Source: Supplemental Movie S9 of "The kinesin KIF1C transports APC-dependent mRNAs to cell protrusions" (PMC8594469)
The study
The authors ask how a group of mRNAs comes to be located where it is in cultured mammalian cells, and whether the kinesin motor KIF1C has a part in it. They image single mRNAs and single motor proteins.

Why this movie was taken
To view both kinds of molecule together in a living NIH/3T3 mouse fibroblast. Green is MCP-GFP, which binds MS2 sites in a β-globin reporter mRNA carrying the mouse Net1 3'UTR. Red is scFv-mScarletI, which binds the 24-repeat SunTag on KIF1C (KIF1C-STx24). No drug or siRNA is stated. Spinning disk confocal, two colours excited one after the other, 7.36 frames per second, 6.45 s in total; the file may repeat frames. The main view is the merge (scale bar 5 µm). The top left inset enlarges the yellow boxed area in three strips: KIF1C-STx24 (greyscale, signal dark), NET1-3'UTR (greyscale, signal dark) and merge (scale bar 1 µm). The clock is in the inset.

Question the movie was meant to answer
How do red and green spots behave over time, in the boxed area and elsewhere, and is there any relation between the two?

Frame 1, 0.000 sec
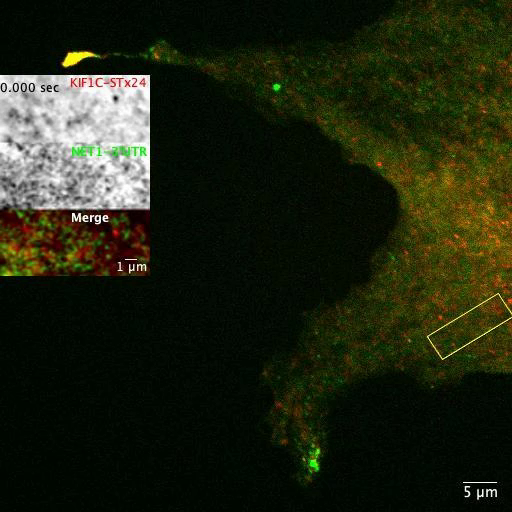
This fibroblast sends selected mRNAs into its protrusions. In other work, the Net1 3'UTR is sufficient to place a transcript there, through APC and stable microtubules. KIF1C, a kinesin-3, walks toward microtubule plus ends, which in fibroblasts mostly point to the periphery, so it is a plausible carrier. Here the β-globin coding region is only a passenger: any targeting should come from the Net1 3'UTR. MCP-GFP reports the reporter mRNA and scFv-mScarletI reports KIF1C, both over a haze that probably includes unbound probe. Shared travel at motor speed, around a micrometre per second, would argue for transport; chance overlap would not last.

The cell already looks polarised for both molecules. The tip of the thin protrusion holds a dense store of KIF1C and mRNA signal, too saturated to tell whether they are bound together. Near the end of the broader protrusion, mRNA clusters strongly with much less KIF1C, so the two need not accumulate in equal proportion. One bright mRNA particle, perhaps a multi-mRNA cluster, sits at the base of the thin protrusion without obvious KIF1C. In the boxed cytoplasm, one distinct KIF1C spot stands out among crowded, weak mRNA signals, with no clear mRNA partner yet. A single frame cannot separate moving, diffusing and anchored particles.

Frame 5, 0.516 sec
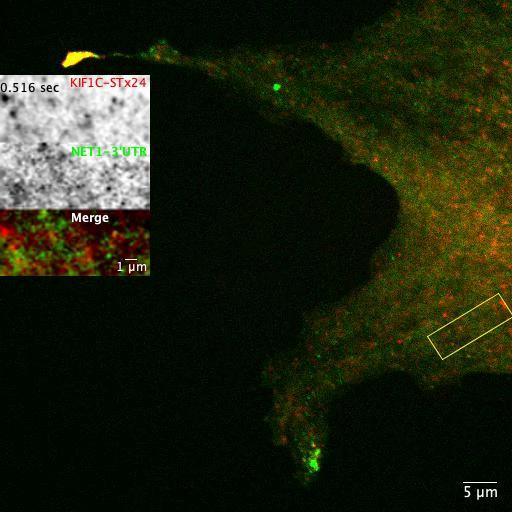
KIF1C is redistributing on a subsecond scale, while the largest mRNA stores hold still. Two strong KIF1C spots now sit at the end of the box nearest the cell interior. One was already crossing the box edge at 0.258 sec, and a bright KIF1C spot lay just outside there at the start. This fits motors running outward along a microtubule, but spots here may swap identities, so I cannot yet give a track. Neither spot has a clear mRNA partner.

A clearer run lies outside the box, on the side of the broader protrusion. A KIF1C spot there steps outward by about 0.7 µm at each main-view update, near 2.8 µm/s. At the start it overlapped an mRNA particle, but that mRNA stays where it was as the motor leaves, so the overlap was a crossing rather than cargo.

One mRNA particle toward the peripheral end of the box stays in place, so it is probably held. Most weaker mRNA signals rearrange, as expected of noise and fast diffusion. The bright particle at the thin protrusion's base and the stores in both protrusions do not move, which suggests retention there.

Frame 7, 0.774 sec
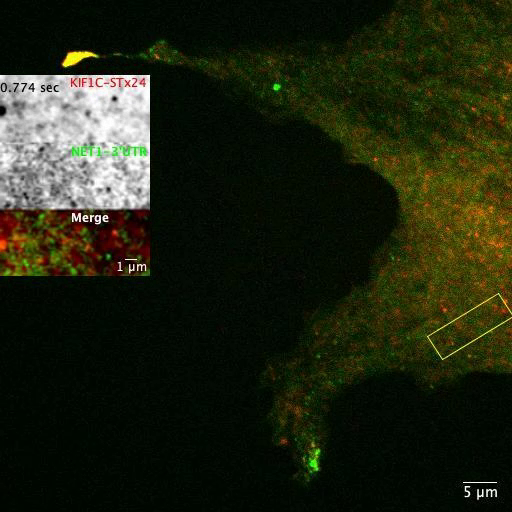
A strong KIF1C spot arrives at the interior end of the box, probably from just outside it. At 0.516 sec two spots lay inside the box end; the main view, which runs one clock step behind the inset, shows a third on the box edge itself at that moment, about 0.7 µm behind the new one. A step of 0.7 µm in 0.26 s suits a fast kinesin, so fresh entry is likelier than a sideways or inward jump by either earlier spot. With a single step, direction still rests on the next positions. Its orange tint in the merge has no discrete mRNA particle beneath it, so I would not call it cargo.

Toward the peripheral end, one KIF1C spot remains near its earlier position while a fainter neighbour is lost. The slow mRNA particle there also holds still, but about 2 µm from that motor, so its retention needs no visible KIF1C.

Elsewhere KIF1C is mixed: a spot on the concave edge persists, while the one outside the box keeps running toward the broader protrusion, another 0.8 µm, though it grows dim. The protrusion mRNA stores remain in place.

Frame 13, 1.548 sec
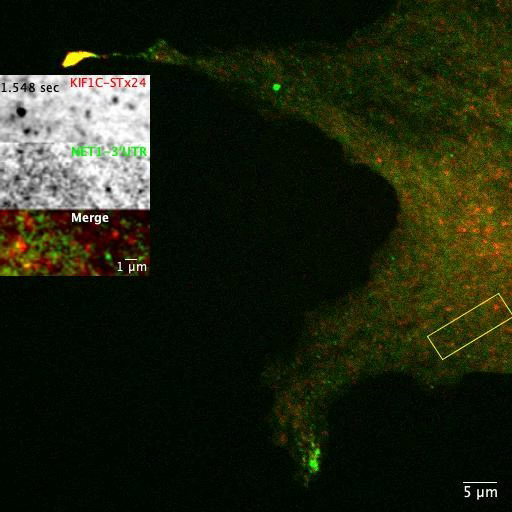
KIF1C now makes a directed run in the boxed cytoplasm. The strong spot that entered at the interior edge advances outward at each clock step to 1.548 sec, along an almost straight path toward the broader protrusion. It covers about 1.6 µm in 0.77 s, a little over 2 µm/s, and much straighter than diffusion would predict. Purified full-length KIF1C walks at about 0.45 µm/s at 25 °C (PMC6584639), so in this cell the motor is probably warmer and relieved of autoinhibition, or helped by other motors on the same cargo. Its size and intensity suggest several motors on one cargo.

A weaker mRNA signal lies on or just behind this motor at 1.032, 1.290 and 1.548 sec, 0.3-0.4 µm behind at the last two. Repeated overlap on a moving spot favours shared transport over chance, but the mRNA background is crowded and the match remains tentative; sequential excitation could also offset fast partners slightly.

Meanwhile the peripheral mRNA particle and its KIF1C neighbour hold still, separately, and the protrusion stores stay put. Transport and retention therefore coexist.

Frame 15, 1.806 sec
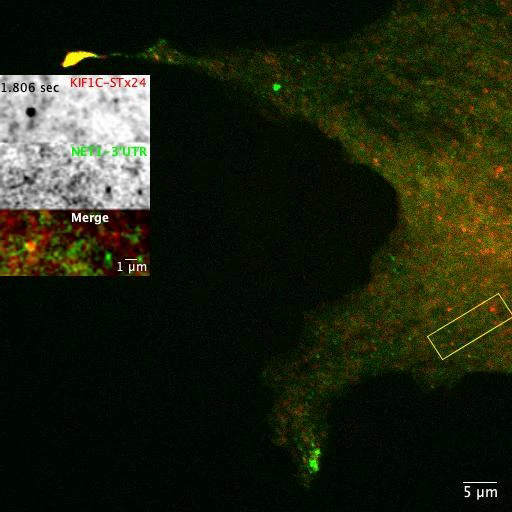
The KIF1C particle keeps walking outward toward the broader protrusion, extending its straight run. It advances another 0.7-0.8 µm in 0.26 s, about 3 µm/s, so this step is at least as fast as the earlier average and still in line. With one short step the speed is uncertain, but a processive run on one microtubule remains the best explanation.

A discrete mRNA signal now lies about 0.4 µm behind the motor on the same line, and the merge stays orange-yellow. At this speed, roughly that lag would arise if the mRNA was imaged half a cycle, about 0.13 s, before the motor, so the two could be bound together. This strengthens shared transport, though the crowded background still prevents certainty.

Several smaller KIF1C spots fade, but the stationary one near the peripheral end is only dimmer and still in place, so it has probably not unbound. The mRNA particle near it stays put as well, without matching KIF1C. The protrusion stores are unchanged.

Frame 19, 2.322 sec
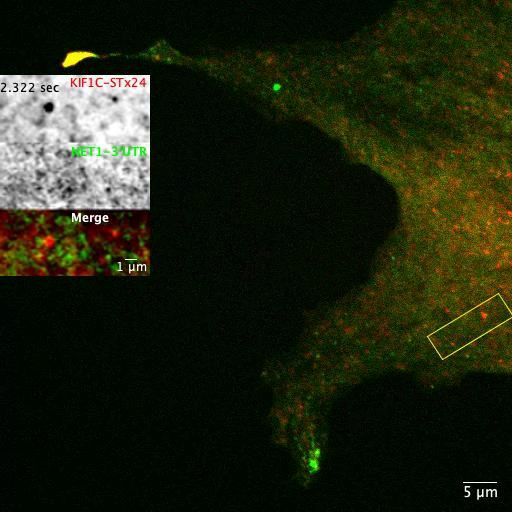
The KIF1C particle continues its processive walk toward the broader protrusion, and its tie to the mRNA becomes both stronger and less simple. It advances about 0.7 and then 0.8 µm in successive clock steps, close to 3 µm/s overall, with no pause or reversal. At 2.064 sec a discrete mRNA signal had moved forward with it, 0.2-0.3 µm behind. A repeated lag on a moving motor is hard to get by chance and fits shared transport with the two colours imaged in turn.

By 2.322 sec only a weak mRNA signal trails, about 0.6 µm back, farther than the lag predicts. The mRNA may have detached, but the stationary peripheral mRNA particle also dims at 2.064 sec and recovers in place, so weak signal or focus could hide a bound transcript.

This motor is not alone. In the cytoplasm facing the concave edge, a fainter KIF1C spot runs along a curved path toward the thin protrusion, about 2 µm in three updates since 1.548 sec, near 2.7 µm/s. The stationary KIF1C spot near the peripheral end of the box is dark again in place. The protrusion stores remain retained.

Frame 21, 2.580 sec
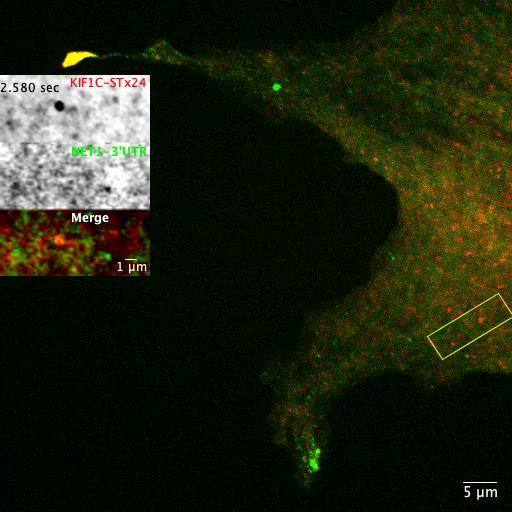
The KIF1C particle keeps walking outward toward the broader protrusion, gaining another 0.8 µm or so in 0.26 s, about 3 µm/s. Since reaching the box edge at 0.774 sec it has covered roughly 4.5 µm in 1.8 s without a visible pause or reversal. It stays compact and intense, as a multi-motor assembly would if it held together on one continuous microtubule path.

Its link to mRNA remains uncertain. The particle turns from red to orange in the merge, so reporter mRNA signal overlaps it again, but I cannot isolate a discrete mRNA particle there or at the earlier 0.3 µm lag. A dim bound transcript could explain this, as could passage through the mottled mRNA background.

About 4 µm ahead and to one side, the peripheral mRNA particle stands out more clearly without moving, so it is probably still held. The stationary KIF1C near it weakens again in place, which fits flicker better than unbinding. The protrusion stores stay retained.

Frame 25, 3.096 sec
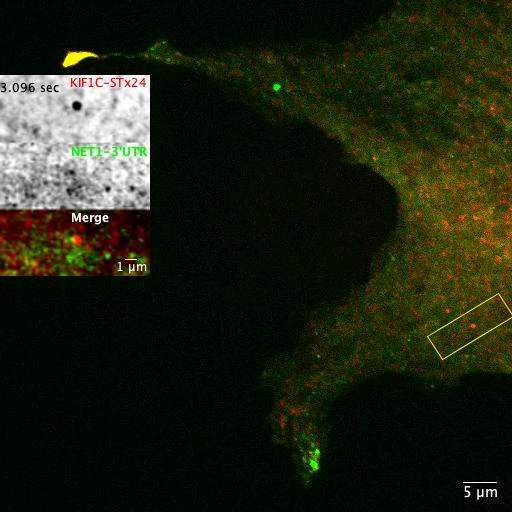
The KIF1C particle keeps walking toward the broader protrusion, and a reporter mRNA signal again travels with it. The motor gains about 0.6 µm and then 0.8 µm in successive clock steps, still near 3 µm/s overall and in line, so the run has now reached about 6 µm. A discrete mRNA signal lies on the same line at 2.838 and 3.096 sec, roughly 0.2 and 0.35 µm behind, and moves forward between them. A 0.13 s delay between colours at this speed would displace a bound partner by about 0.4 µm, so a shared complex fits.

This weakens the case for detachment at 2.322 sec; the mRNA was more likely dim or out of focus, although a fresh encounter remains possible.

A second strong KIF1C particle now runs in the upper cytoplasm, far from the box. It has come in from the cell interior and heads toward the thin protrusion, 1.5 µm in two updates, near 2.9 µm/s. Outward traffic thus serves both protrusions at similar speed. Near the box's peripheral end the mRNA particle dims at 2.838 sec and recovers in place, and the stationary KIF1C spot has faded. The protrusion stores stay retained.

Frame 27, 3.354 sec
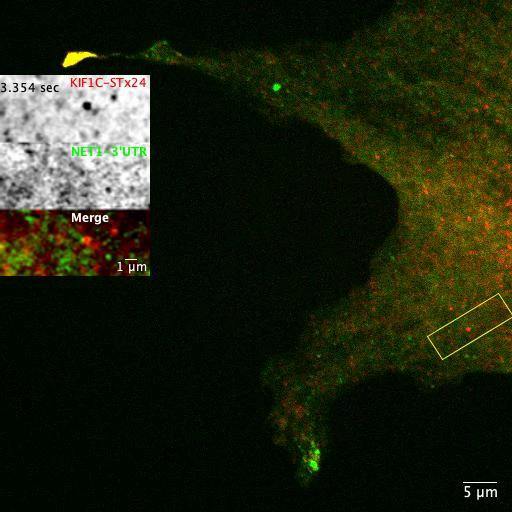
The KIF1C particle is still walking outward toward the broader protrusion, now about 7 µm into an almost straight run. It gains another 0.8-0.9 µm in 0.26 s, a little over 3 µm/s, and stays compact and strong, so the motor assembly has not visibly lost its grip or slowed.

The mRNA link is less obvious but not gone. A small mRNA signal trails about 0.4 µm behind, the lag expected for a bound partner at this speed, although the merge shows only a slight orange tint. Part of such a weak signal could be KIF1C light leaking into the reporter channel, since motionless KIF1C spots also show a trace there, so it neither proves cargo nor suggests release.

The stationary KIF1C spot about 2 µm ahead and to one side is dark again at its old position, so its earlier fading was flicker or focus rather than loss. The peripheral mRNA particle remains in place, and a second one nearer the box end, first clear at 2.322 sec, also stays where it was. Both are held without visible KIF1C. The protrusion stores are unchanged.

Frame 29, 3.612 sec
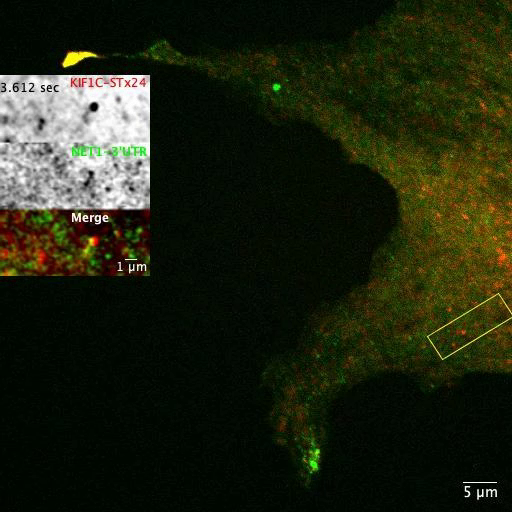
The KIF1C particle continues outward with reporter mRNA clearly visible beside it again, which makes shared transport more likely. It advances about 0.5-0.6 µm in 0.26 s, nearer 2 µm/s than 3, but one shorter step need not mean slowing. The run now totals about 7.5 µm without a visible pause.

A dark mRNA signal lies on the motor's path 0.15-0.25 µm behind, within the range seen before, and turns its trailing edge yellow. It is among the strongest so far while the motor's own signal is unchanged, so a transcript probably adds to any leak between channels. A second mRNA signal extends almost 1 µm to one side, off the path, and may be an unrelated neighbour.

The stationary KIF1C spot ahead is a little fainter and perhaps 0.3 µm farther out, too little to distinguish walking from jitter. The peripheral mRNA particle and the second one nearer the box end stay put. In the upper cytoplasm the second KIF1C run continues toward the thin protrusion. The protrusion stores remain retained.

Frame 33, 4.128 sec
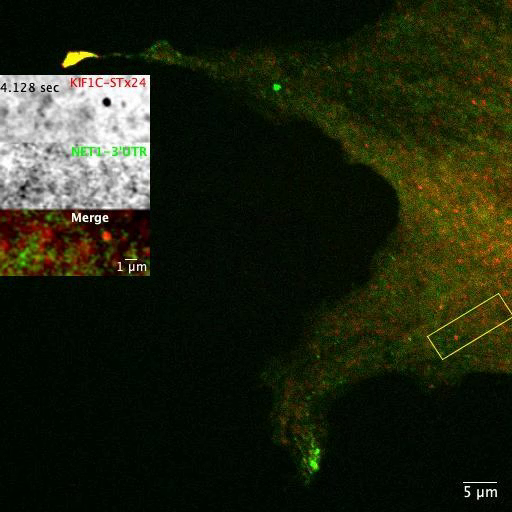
The KIF1C particle continues toward the broader protrusion, but its advance becomes uneven. It gains about 0.8 µm by 3.870 sec and only 0.4 µm in the next 0.26 s, bending slightly to one side. Its rate thus falls from about 3 to 1.5 µm/s, without reversal or loss of the compact spot. Drag, an obstacle or a brief pause between time points could slow it, but one short step cannot choose between these. The run now approaches 9 µm.

Reporter signal beside the motor is weak at both time points. It lies about 0.3 µm behind and slightly off the path at 3.870 sec, and only 0.15 µm behind at 4.128 sec, as a bound partner should when the motor slows. Contrast is poor: the stationary mRNA particle, now about 1.7 µm to the side, is also at its faintest at 4.128 sec. The weak signal therefore gives no case for release, nor a firm one for binding.

The stationary KIF1C spot, still dark at 3.612 sec, is no longer visible ahead. The second KIF1C particle, in the upper cytoplasm, has now run about 4.5 µm toward the thin protrusion at a steady pace. The protrusion stores remain in place.

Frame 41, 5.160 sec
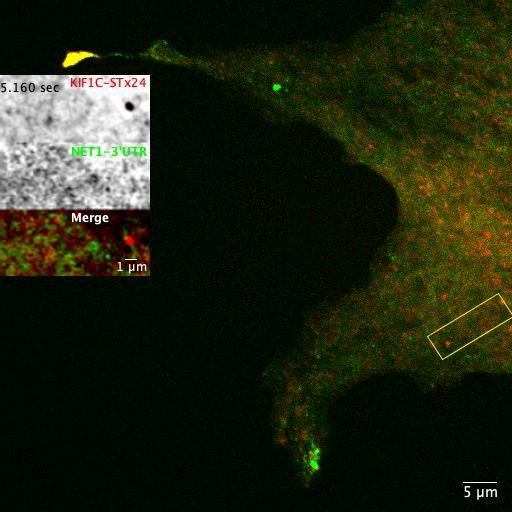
The KIF1C particle slows, then speeds up again without letting go of its track. It gains only about 0.3 µm per clock step to 4.644 sec (1.0-1.4 µm/s), then about 0.65 µm per step to 5.160 sec, near 2.5 µm/s. The short step at 4.128 sec therefore began a real slow phase of roughly 0.8 s. The path bends toward the place where the stationary KIF1C spot sat until 3.612 sec; the motor passes within about 0.2 µm of it at 4.644 sec, then turns away as speed recovers. A local obstacle, such as a docked cargo or a microtubule crossing, could explain both the earlier resting spot and the slowing, though microtubules are unlabelled. The run now approaches 11 µm.

Reporter signal overlaps or trails the motor at 4.386 and 4.644 sec. At 4.902 and 5.160 sec the particle is almost purely KIF1C, with only a faint signal 0.4 µm behind, no stronger than leak between channels might give. A transcript may be dim or gone.

The stationary mRNA particle stays as the motor passes about 1.7 µm to its side, so it is not picked up. The second KIF1C run, toward the thin protrusion, shows no comparable slow phase. The protrusion stores are unchanged.

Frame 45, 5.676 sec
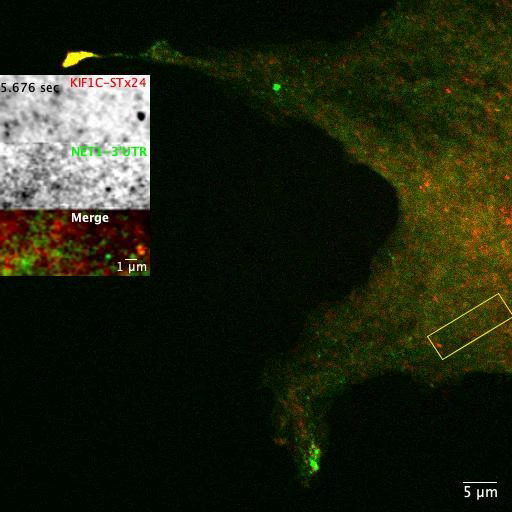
The KIF1C particle holds its recovered pace as it nears the box's peripheral end, gaining about 0.7 and then 0.5-0.6 µm in successive clock steps, or 2.0-2.8 µm/s. The slow phase was therefore temporary, and the run is now about 12 µm. The path keeps bending to the side. A curved microtubule would produce this, as would a switch to another one.

Reporter mRNA signal is again with the motor. At 5.418 sec the particle is mostly KIF1C with a thin yellowish trailing edge, where a small mRNA signal lies about 0.4 µm behind, the lag expected of bound cargo. By 5.676 sec a dark mRNA signal lies almost on it and the merge turns orange-yellow. The expected lag is missing at that point and another mRNA particle sits about 0.8 µm behind, so a chance neighbour remains possible there.

The stationary mRNA particle is dim at 5.418 sec and strong again in place after the motor has passed, so it is still retained, and weak moments alone cannot prove release. The protrusion stores are unchanged.

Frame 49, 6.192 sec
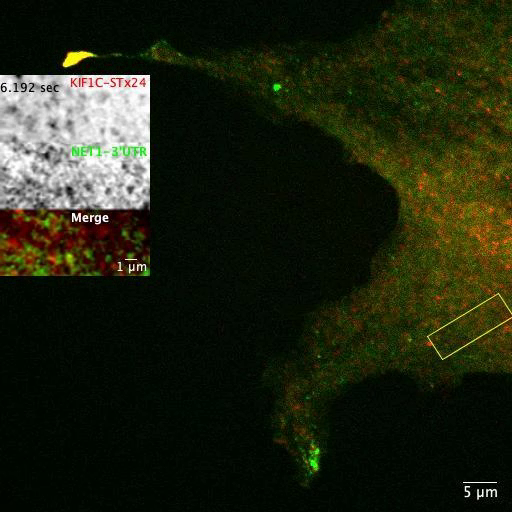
The KIF1C particle walks out of the box toward the broader protrusion, still processive. It reaches the box's peripheral edge at 5.934 sec and is gone from the inset by 6.192 sec. The main view, one clock step behind, shows it on the edge in line with its path, so this is the same particle caught as it leaves, not a second one beyond. It has gained about 0.75 µm in 0.26 s, near 2.9 µm/s. The run is therefore about 13 µm, as would suit a multi-motor assembly that keeps hold while individual heads let go.

Reporter mRNA is not clearly carried through this last stretch. The particle is red-orange at the edge without a discrete mRNA partner, and outside the box only the coarser merge is available. The mRNA particle that sat about 0.8 µm behind it at 5.676 sec stays in place as the motor leaves, so it was a bystander rather than trailing cargo. Shared transport remains likely for the earlier run, but binding at the end is unresolved.

The stationary mRNA particle is fainter but in place, and the protrusion stores remain retained. The second KIF1C particle also keeps running, toward the thin protrusion.

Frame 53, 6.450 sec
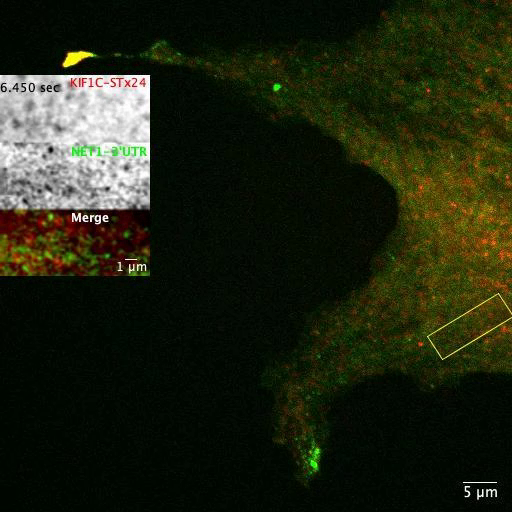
The KIF1C particle keeps walking outward beyond the box on nearly the same heading. It adds about 1.4 µm over two main-view updates, about 2.7 µm/s, so it has neither sped up nor tired, and the run totals about 14 µm since entry. The particle looks almost purely KIF1C here, without a distinct reporter mRNA beside it, so whether it still carries cargo stays open. It is still more than 20 µm from the mRNA cluster in the broader protrusion, so delivery is not observed. The second KIF1C particle has meanwhile run about 11 µm toward the thin protrusion at the same speed, also without arriving.

Behind the first motor, the boxed cytoplasm holds only weak KIF1C. A sharp mRNA particle toward the box's interior end has recurred at the same place since about 3.6 sec; it lies nearly 6 µm from the retained peripheral particle, so it is another one held without matching KIF1C. The protrusion stores are unchanged. Overall, the movie supports KIF1C-linked transport of some reporter mRNA alongside mRNA anchored without obvious motor; it does not show that KIF1C is required.

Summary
This fibroblast appears to combine motor transport of reporter mRNA with retention at fixed sites. KIF1C appeared at the inner edge of the boxed cytoplasm by 0.774 sec, then walked outward, mostly at 2-3 µm/s. It slowed to about 1-1.5 µm/s between 3.870 and 4.644 sec, recovered, bent its path and left the box after 5.934 sec. Its run of about 14 µm fits several motors on one cargo, probably along microtubules, which are unlabelled. Net1 3'UTR mRNA signal went with it, strong at some moments and weak at others, on average about 0.3 µm behind, a lag that sequential imaging could produce.

It was not the only motor running. A second strong KIF1C particle ran about 11 µm through the upper cytoplasm toward the thin protrusion, and fainter ones ran 5-10 µm on other outward paths, all at about 2.6-2.8 µm/s.

Other mRNA stayed put: the bright particle at the thin protrusion's base, the cluster in the broader protrusion, and at least three dim particles in the box, one of which the motor passed at 1.7 µm. In other work, Net1 3'UTR reporters form clusters at protrusion tips that take in arriving particles (PMC6639073). Neither strong motor reached a store, so delivery was not seen.

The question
The movie answers the question partly. Many KIF1C spots flicker or jitter in place, but several make sustained outward runs. For the boxed motor, mRNA signal lies behind it within about 0.6 µm, or on it, at nearly every clock step from 1.032 to 5.676 sec, and far more often than when the same positions are compared with other times. It is clearest at 2.064, 2.838, 3.096, 3.612 and 4.644 sec. The changes in strength are no larger than the background mottle, so the faint moments do not show release. The weak floor could be partly KIF1C light leaking into the reporter channel, since motionless KIF1C spots show a trace too, and the same lag would follow. Shared transport is therefore likely, continuous binding unproven. Whether the other runs carry mRNA cannot be resolved in the main view. The bright stationary mRNA has no clear KIF1C partner. Runs without perturbation cannot show that KIF1C is required, although KIF1C knockout cells elsewhere do mislocalise NET1 mRNA (PMC11294625).

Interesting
1. The two protrusions store the molecules in different proportions throughout: the thin tip is rich in both, the broader one mainly in mRNA. Anchored mRNA may outlast its motor. I am confident of the difference, though the thin tip is saturated, and unsure of the cause. Unsaturated imaging and photobleaching recovery of each molecule would test turnover.

2. KIF1C slows for about 0.8 s as it nears the spot where a KIF1C signal had rested until 3.612 sec, passes within about 0.2 µm of that place, then recovers and turns away. A docked cargo or a microtubule crossing could cause both. I am fairly sure of the slowing and its place, not of its cause. Labelled microtubules and organelles would test it.

3. Speed does not follow brightness. Running KIF1C spots differ more than twofold in intensity yet share nearly the same speed, several times the 0.45 µm/s of purified KIF1C at 25 °C (PMC6584639). Stepping rate rather than motor number may set the pace, with temperature, release from autoinhibition or partner motors raising it. The shared speed is clear, its basis a guess. Intensity calibration and vesicle markers would help.

